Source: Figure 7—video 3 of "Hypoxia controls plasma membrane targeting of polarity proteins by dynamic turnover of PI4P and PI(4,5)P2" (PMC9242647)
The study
The authors use live imaging of Drosophila epithelial cells and cultured human cells to ask how hypoxia and ATP shortage affect the phosphoinositides PI4P and PIP2 at the plasma membrane.

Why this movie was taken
It follows a PIP2 sensor and an ATP sensor in the same living HEK293 cells. Cells were starved of glucose for six hours, then treated with 2-deoxyglucose and antimycin to inhibit ATP production; the drugs were later washed out. The times of drug addition and washout are not marked in the two frames seen. Left, green: PLC-PH::GFP, which binds PIP2. Middle, magenta: MaLionR, an ATP sensor whose brightness rises with ATP. Right, grey: unlabelled, probably the CellMask plasma membrane dye (not certain). The two rows appear to show two different cells. Confocal, 37 °C; printed clock 0 to 99 min, roughly 1 min per distinct frame. No scale bar is visible.

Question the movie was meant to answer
How do the location of the PIP2 sensor and the brightness of the ATP sensor behave over time during ATP inhibition and after washout, and how do they relate in time within each cell?

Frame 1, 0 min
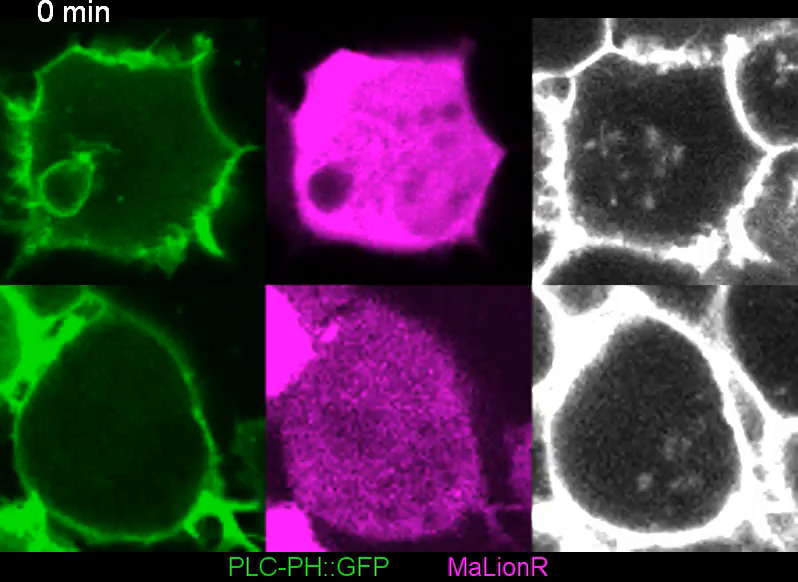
In these HEK293 cells, PIP2 on the inner face of the plasma membrane is maintained by constant turnover. Lipid kinases use ATP to phosphorylate PI to PI4P and then PI4P to PIP2, while phosphatases and phospholipase C remove it. PLC-PH::GFP reports this pool by binding the PIP2 headgroup, so it should move into the cytosol if PIP2 falls. After glucose starvation, cells probably rely heavily on mitochondria; antimycin blocks respiration and 2-deoxyglucose blocks glycolysis, so together they test whether the PIP2 pool survives an ATP shortage.

At this first time point both cells hold PIP2 at the surface: PLC-PH outlines each cell, including the thin protrusions of the upper one, over a dim cytosol. The upper cell also carries PLC-PH on a ring around a compartment that excludes MaLionR. This is probably a PIP2-bearing vacuole, or a deep infolding of the surface, though the presumed membrane dye shows no clear matching ring.

MaLionR fills the upper cell brightly, consistent with available ATP, and is much weaker in the lower cell. Because its brightness also depends on expression, that difference does not show that the lower cell has less ATP. Each cell must serve as its own baseline, and saturation in the upper cell could hide a small early drop.

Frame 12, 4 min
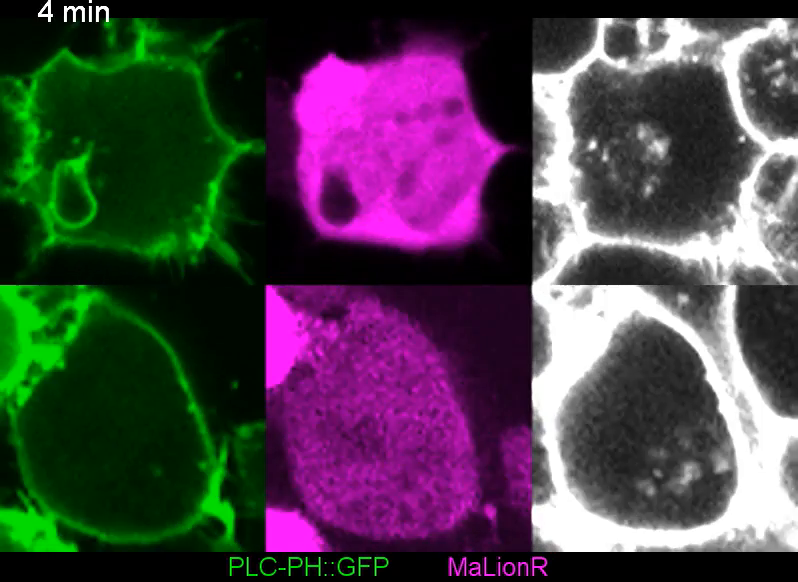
Both cells still hold their PIP2 at the plasma membrane, so lipid kinases are probably still keeping pace with PIP2 removal. PLC-PH stays on the surface as a continuous outline, with no clear rise in either cytosol. Actin-based remodelling, itself ATP-dependent, probably continues too: the upper cell's protrusions rearrange and its upper edge dents inward by 4 min. Its PIP2-bearing compartment stretches from round to pear-shaped over these minutes without losing PLC-PH, which suggests a pliable membrane under changing tension, but does not settle whether it is a vacuole or an infolding. The dye-marked probable endosomes in both cells change their arrangement from minute to minute, as expected if transport is active, although a small focus change at about 2 min adds to this.

MaLionR in the upper cell stays bright through 3 min, then dims over much of the cell at 4 min, by about a tenth in its unsaturated parts, while one lobe remains saturated. The lower cell dips by a similar fraction over the same minute, but only back to its 0 to 1 min level. A dip shared by two cells is harder to blame on the upper cell's shape change and could be the first fall in ATP, though it is still too small to be sure. If ATP is falling, PIP2 has not yet followed.

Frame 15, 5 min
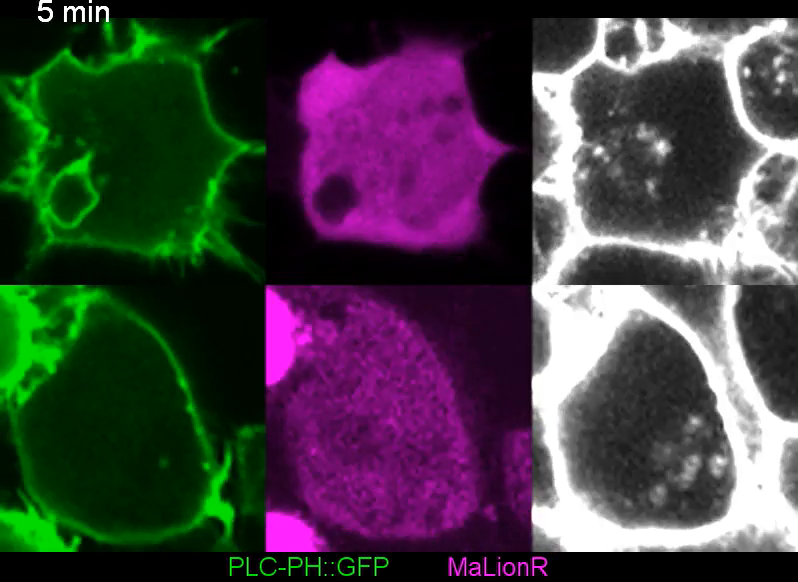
ATP is now probably falling in both cells. MaLionR in the upper cell dims from edge to edge within a minute, by about a third and including the lobe that was still saturated at 4 min, while the cell outline hardly changes; the lower cell loses about a fifth in the same minute, and a neighbour dims with it. A fall shared by separate cells makes local thickness or focus an unlikely cause. Bleaching is also unlikely to start so abruptly after a bright, stable period, though acidification could contribute, since such sensors can respond to pH. A fall this fast would fit ATP consumption continuing after both supply routes are blocked, although the drug time is unmarked.

PIP2 has not followed: PLC-PH still outlines both cells and the upper cell's compartment, which has rounded up again, and neither cytosol brightens. The remaining ATP may still support the lipid kinases, or the existing PIP2 may simply take longer to be removed. In both cells, the ATP drop therefore appears to come first.

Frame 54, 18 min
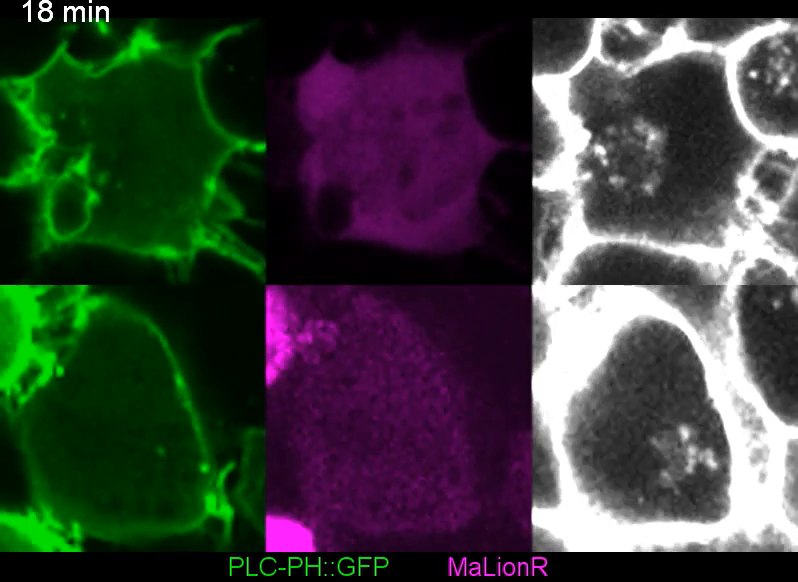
ATP has dropped to a low level in both cells, and PIP2 has begun to leave the plasma membrane slowly. MaLionR falls steeply in both cells until 7 min, then stops falling and drifts slightly upward to 18 min, most clearly in the upper cell; this step without further loss argues against bleaching. The low level may reflect residual ATP or the sensor's lower limit, so it does not mean ATP is gone.

PIP2 outlasts the drop. PLC-PH still outlines both cells through 18 min, but the lower cell's cytosol begins to brighten at about 10 min and has gained roughly two fifths by 18 min, while the upper cell's outline weakens from about 12 min with a smaller cytosolic rise. The lower cell's left and bottom edges had already dimmed by about a quarter by 7 min with no cytosolic gain, so a tilt of the membrane or a small focus change probably explains that part. PIP2 loss thus starts about five minutes after ATP has bottomed out and is still modest, which suggests that kinases work for a while on scarce ATP or existing PI4P, or that PIP2 is removed slowly.

The dye-marked probable endosomes, which reshuffled during the first minutes, hold almost the same arrangement in both cells from about 8 min. Vesicle transport by ATP-using motors has therefore probably slowed with the ATP drop, well before most PIP2 is lost.

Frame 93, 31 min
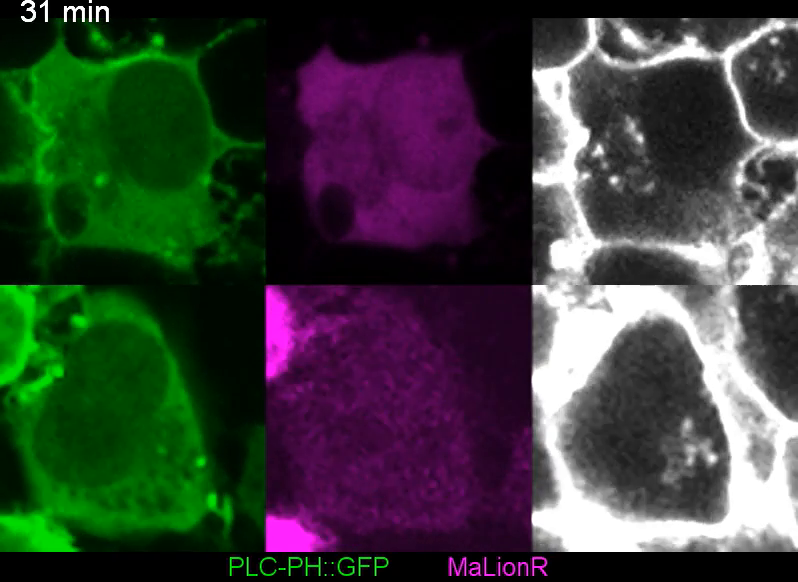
Both cells are now losing most of the PIP2 from their plasma membranes. PLC-PH leaves the surface and fills the cytosol, clearly by about 24 min in the lower cell and 26 to 29 min in the upper one, where only a weak outline remains by 31 min. The presumed membrane dye still borders both cells, so the membrane itself persists, and the upper cell's cytosolic rise is not easily blamed on focus. The released sensor leaves a darker round nucleus in each cell, probably because it enters the nucleus slowly. In the lower cell it also reveals small dark gaps in the basal cytoplasm, probably organelles that exclude it.

MaLionR stays far below its starting level, so the bulk of PIP2 loss follows the ATP drop by roughly 20 min. Starved kinases probably fall behind phosphatases, which need no ATP. Phospholipase C could contribute, and its product IP3 can also bind PLC-PH and displace it from PIP2 (PMC2755470). Within its low range MaLionR creeps upward, by about a quarter in the upper cell since 18 min and less in the lower one. This may be a small ATP or pH change; it does not restore PIP2.

The upper cell's compartment loses most of its PLC-PH ring yet still excludes MaLionR, so it outlasts its PIP2. Nearby PLC-PH-marked protrusions also fade or collapse, perhaps as PIP2-dependent actin attachment weakens.

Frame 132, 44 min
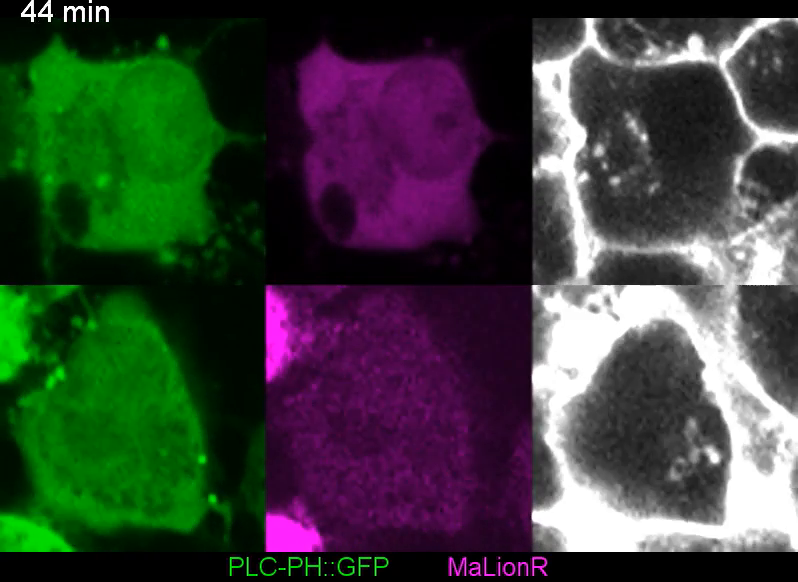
Both cells have now lost nearly all detectable PIP2 from the plasma membrane. PLC-PH's remaining outline fades into the cytosol by 44 min, leaving a weak trace along the upper cell's left side and a few spots on the lower cell's edge. The presumed membrane dye still borders both cells. MaLionR remains far below its starting level, though it keeps creeping up slightly in both cells; any such gain is too small to rebuild PIP2, or it reflects pH rather than ATP.

The freed sensor also enters the nucleus. The upper cell's nucleus fills mostly between 32 and 35 min, while the lower cell's fills gradually, matching its cytosol by 44 min. MaLionR in the upper nucleus barely changes as PLC-PH there roughly doubles, so its slow creep is not PLC-PH signal leaking between channels. The abrupt filling suggests more than slow diffusion. In the study's companion movie of another HEK293 cell, a PI4P sensor that had been kept out of the nucleus enters it within about a minute at 31 min, together with a PLC-PH sensor, so the change is probably in the nuclear envelope's permeability rather than in one sensor's export. In other cells, antimycin did not detectably widen the pore scaffold (PMC12945098), so any change probably lies in the pore's inner barrier or elsewhere in the envelope. MaLionR was already nuclear and could not reveal it.

The upper cell's compartment still excludes both sensors, and PLC-PH-marked protrusions beside it break into scattered fragments, probably as their actin support fails.

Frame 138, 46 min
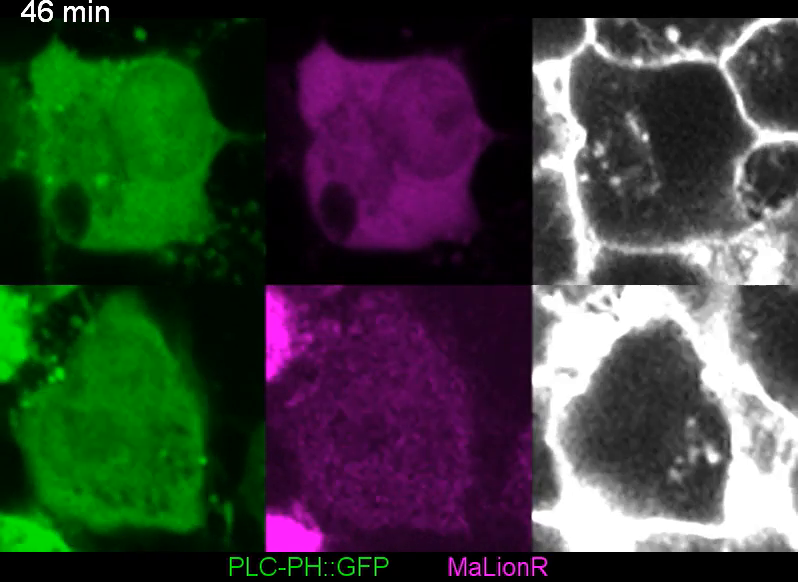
Both cells stay in the same ATP-poor, PIP2-depleted state, with no sign of recovery. MaLionR holds the slightly raised but still low level it had reached by 44 min, and PLC-PH stays spread through cytosol and nucleus. The last surface traces, the line along the upper cell's left side and the spots on the lower cell's right edge, are faint and do not strengthen. The lower cell's border also looks broader and hazier in the presumed membrane dye, so a small focus change may affect how they look.

The small dark gaps that the freed sensor outlines in the lower cell's basal cytoplasm persist, as expected for organelles that exclude it. Inside both cells, the clusters of dye-marked spots, probably endosomes carrying internalised dye, stay in place, continuing the near standstill that set in as ATP fell. That fits slowed, ATP-dependent transport. The upper cell's compartment persists unchanged.

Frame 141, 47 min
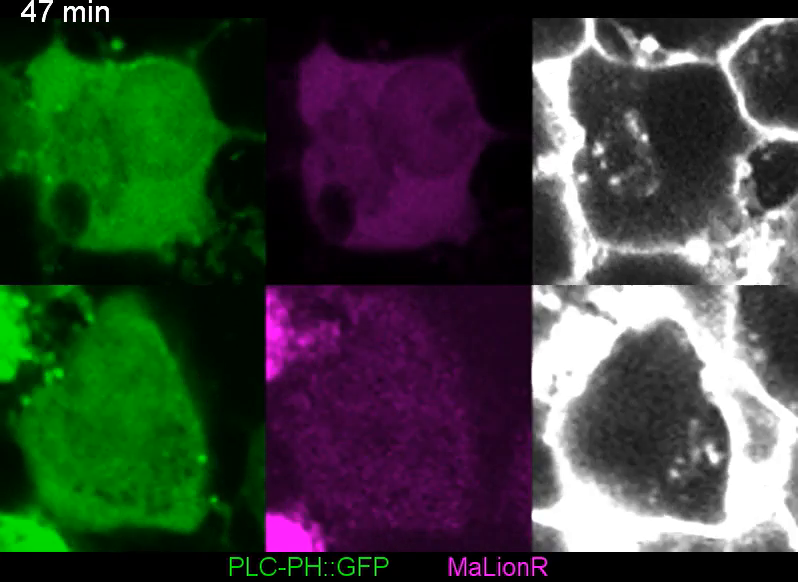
The ATP sensor steps down in both cells at once, yet PIP2 shows no matching change. In the upper cell MaLionR dims by more than a quarter across cytosol and nucleus within one minute, and in the lower cell by about a fifth, while PLC-PH keeps its brightness and stays spread through both, so a focus or thickness change is an unlikely cause. The step mainly undoes the slow upward creep of the preceding forty minutes and returns both cells to about the level first reached at 7 min. It therefore need not mean a new fall in ATP, and does not show that the level at 7 min was above the sensor's lower limit. A pH change acting on MaLionR is a good alternative.

Several neighbouring structures rearrange in the same minute: the cell to the right of the upper cell changes outline, and the bright neighbour above and left of the lower cell becomes more patchy. A simultaneous step in both cells points to a change in their bath, probably the drug washout, though its time is unmarked. In the study's companion movie with a PI4P sensor, MaLionR makes the same creep and the same step, in both cells, at 47 to 49 min, which supports a handling event rather than a peculiarity of these cells. Faint PLC-PH threads are clearer beside the upper cell, yet its surface outline has not returned, so PIP2 recovery is not established.

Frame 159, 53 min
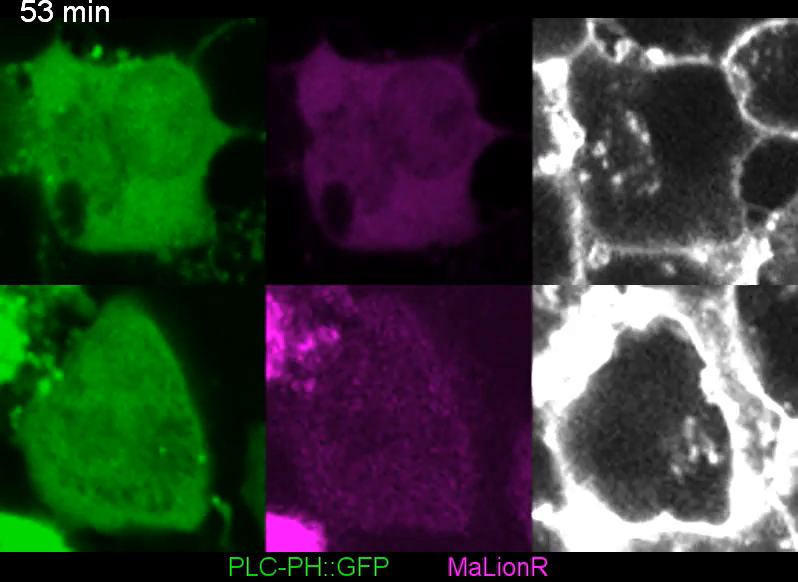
Both cells remain short of ATP and depleted of surface PIP2, so the disturbance at 47 min has not led to recovery six minutes later. MaLionR stays at its new low level in the upper cell, making that step a lasting change rather than a flicker, and the lower cell drifts no higher. PLC-PH still fills cytosol and nucleus without redrawing either outline. If 47 min was the washout, mitochondria and kinases have not yet detectably restarted, but the frames do not settle the timing.

A few PLC-PH spots appear on the upper cell's top edge at 53 min, where the presumed membrane dye also becomes irregular. This is probably local membrane folding or blebbing rather than PIP2 resynthesis.

The dye-marked probable endosomes keep nearly the same arrangement in both cells, strengthening the case for slowed transport. The lower cell's basal gaps in PLC-PH become more distinct and elongated, which would fit swollen or rearranged organelles, though a small focus shift could also reveal them.

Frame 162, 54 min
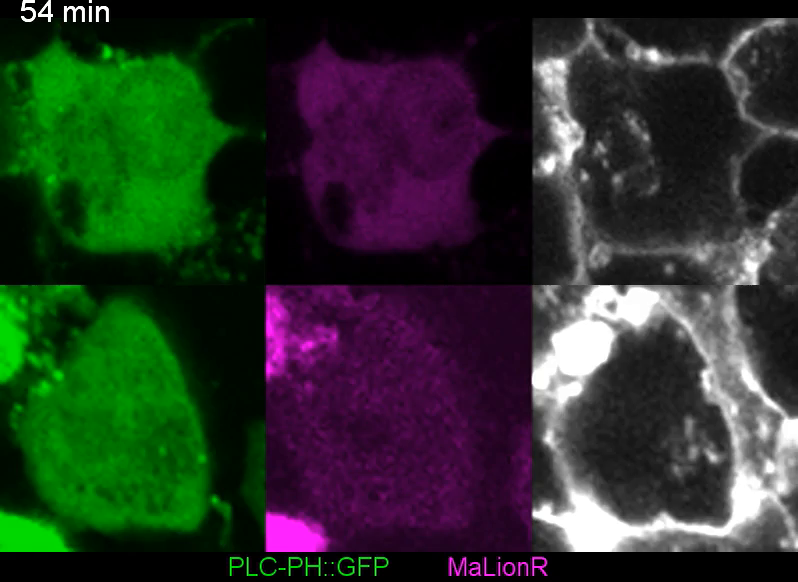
Neither cell has begun to recover. MaLionR stays low in both, and PLC-PH remains in cytosol and nucleus without redrawing either surface, so seven minutes after the step at 47 min ATP synthesis and PIP2 resynthesis have still not detectably restarted.

The presumed membrane dye dims by about a third within this minute, but by nearly the same fraction at the cell borders, in the probable endosomes and in the dim cell interiors, and in both cells alike. Loss of dye from the bath or the membrane would not empty enclosed endosomes equally and at once, so this is probably a change in the dye channel's sensitivity rather than a cellular event, and it does not mark a washout. The rounded bodies that now stand out beside the lower cell were probably hidden before by saturation. A slower loss of dye signal in the upper cell and its neighbours, about a fifth between 47 and 53 min, is more likely to be real and fits dye no longer being supplied after a bath change at 47 min.

The probable endosomes keep their arrangement, so transport remains slowed. The upper cell's compartment becomes more angular but still excludes both sensors, perhaps as its membrane loses tension.

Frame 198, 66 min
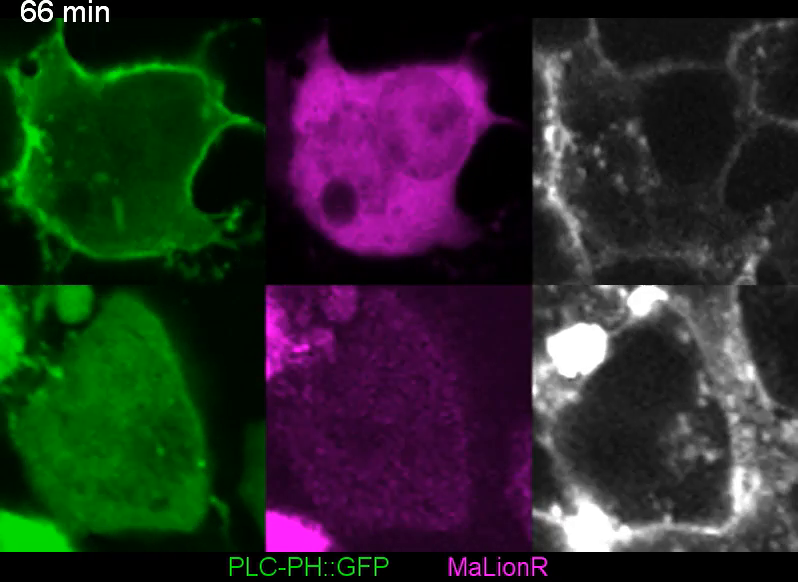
The upper cell is now recovering ATP and rebuilding its plasma membrane PIP2, while the lower cell stays depleted. MaLionR in the upper cell creeps up by about a tenth from 60 to 62 min, brightens clearly from 63 min, then rises steeply by 66 min. PLC-PH starts to leave the cytosol at 63 min, redraws most of the outline by 64 min, and has largely emptied from cytosol and nucleus by 65 min. ATP therefore probably begins to rise a minute or two before PIP2 returns, but PIP2 is mostly back when MaLionR has regained only a fifth to a third of its lost brightness, probably because kinases need only part of the normal ATP supply. Return takes two to three minutes, against the roughly 20-minute lag before PIP2 loss. The presumed membrane dye does not brighten, so extra membrane in focus cannot explain the new outline.

The timing fits a washout at about 47 min, with some 15 min needed to restart ATP synthesis, without proving it. The lower cell's MaLionR is still flat and it has no PLC-PH outline, so ATP probably restarts cell by cell.

The upper cell's compartment rounds up but has not yet regained a clear PLC-PH ring, so its PIP2 returns later than that of the outer surface; this leaves open whether it is a vacuole or an infolding.

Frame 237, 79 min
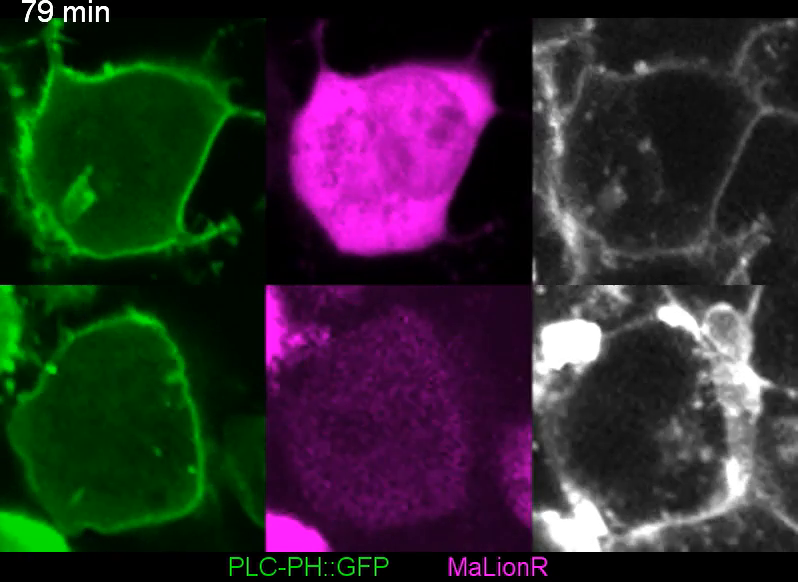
Both cells have now rebuilt plasma membrane PIP2, the lower one roughly seven to ten minutes after the upper. In the lower cell, PLC-PH starts clearing from cytosol and nucleus at about 67 min, stands out along the right edge by 72 to 74 min, and forms a nearly complete outline by 79 min. Its MaLionR is almost unchanged while half of this redistribution takes place, and by 79 min has regained only about a tenth of the brightness it lost. A modest ATP supply therefore probably suffices for the kinases, though a dim sensor may not report small gains in ATP well.

In the upper cell, MaLionR climbs steeply to a peak at about 69 min and then levels off. Parts of the cytoplasm saturate, but the nucleus does not, and it has returned to about its starting brightness, so the sensor signal has fully recovered.

The upper cell's compartment regains its PLC-PH ring at 70 to 72 min, after the outer surface, then shrinks and folds into a bright sheet by 79 min as MaLionR fills its space. Fluid has probably drained or been expelled. Dye-marked probable endosomes also begin to rearrange again by 76 to 79 min, consistent with restarted transport.

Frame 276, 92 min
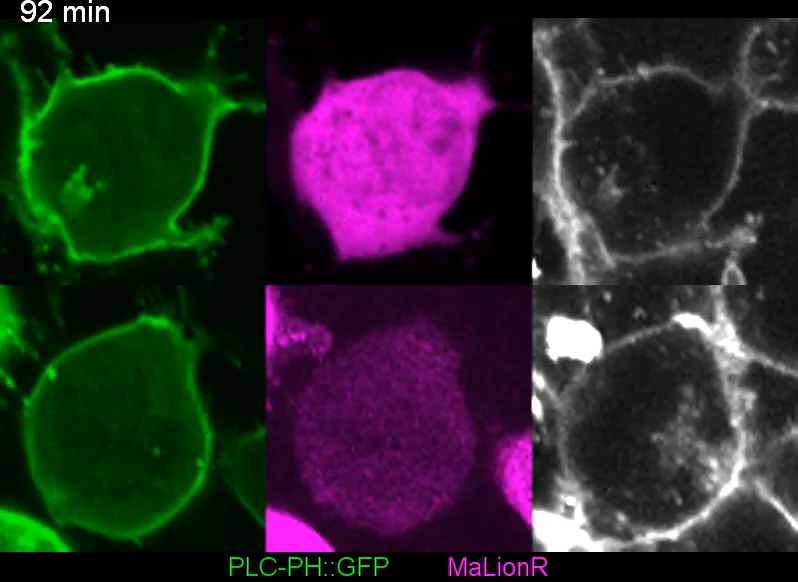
Both cells now hold their rebuilt PIP2 at the plasma membrane, and the lower cell's ATP recovery becomes more convincing. Its MaLionR edges up through the interval and by 92 min has regained about a quarter of the brightness it lost, while a neighbour to its right brightens more, though that neighbour is also shifting into view. ATP therefore seems to keep rising after PIP2 has largely returned, supporting the idea that the kinases need only a partial supply. PLC-PH in the lower cell becomes a more even outline rather than a stronger one, suggesting a new balance of synthesis and removal. The upper cell's MaLionR, now mostly below saturation, stays near its starting level and declines by a few percent, so its ATP has stopped rising.

The lower cell's dented left side rounds out by about 85 min. Beside its right edge, a dye-marked rounded body disappears by 83 min and the broad membrane band narrows to a tighter border by 92 min. Renewed cortical tension and adhesion probably contribute. The upper cell's collapsed compartment stays a PLC-PH-marked fold, becoming more compact without refilling.

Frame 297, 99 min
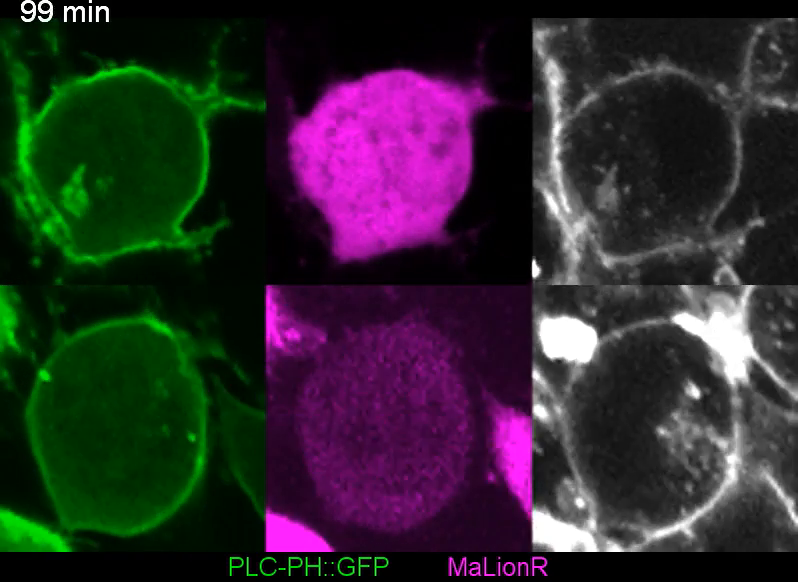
Both cells have settled into a recovered state in which PIP2 synthesis again balances its removal. PLC-PH keeps a continuous outline over a dim cytosol in each, and the lower cell's MaLionR is nearly flat from 92 to 99 min, so its rise has slowed although it remains well below its starting brightness. The upper cell's MaLionR, no longer saturated, is steady near its starting level. In both cells the sequence was the same: ATP fell first and PIP2 followed after a long delay, while on recovery PIP2 returned before ATP had finished rising.

Surface remodelling continues. The upper cell draws in its right-hand corners and its right side bulges outward into a smooth curve, and the lower cell's upper right shoulder smooths, probably through renewed cortical contraction. The dye-rich mass outside that shoulder expands beside only a faint PLC-PH frill, so it is probably mostly neighbouring membrane or debris. The lower cell's probable endosomes include brighter spots from 95 min, consistent with trafficking or fusion. The upper cell's collapsed compartment persists as a PLC-PH-marked fold.

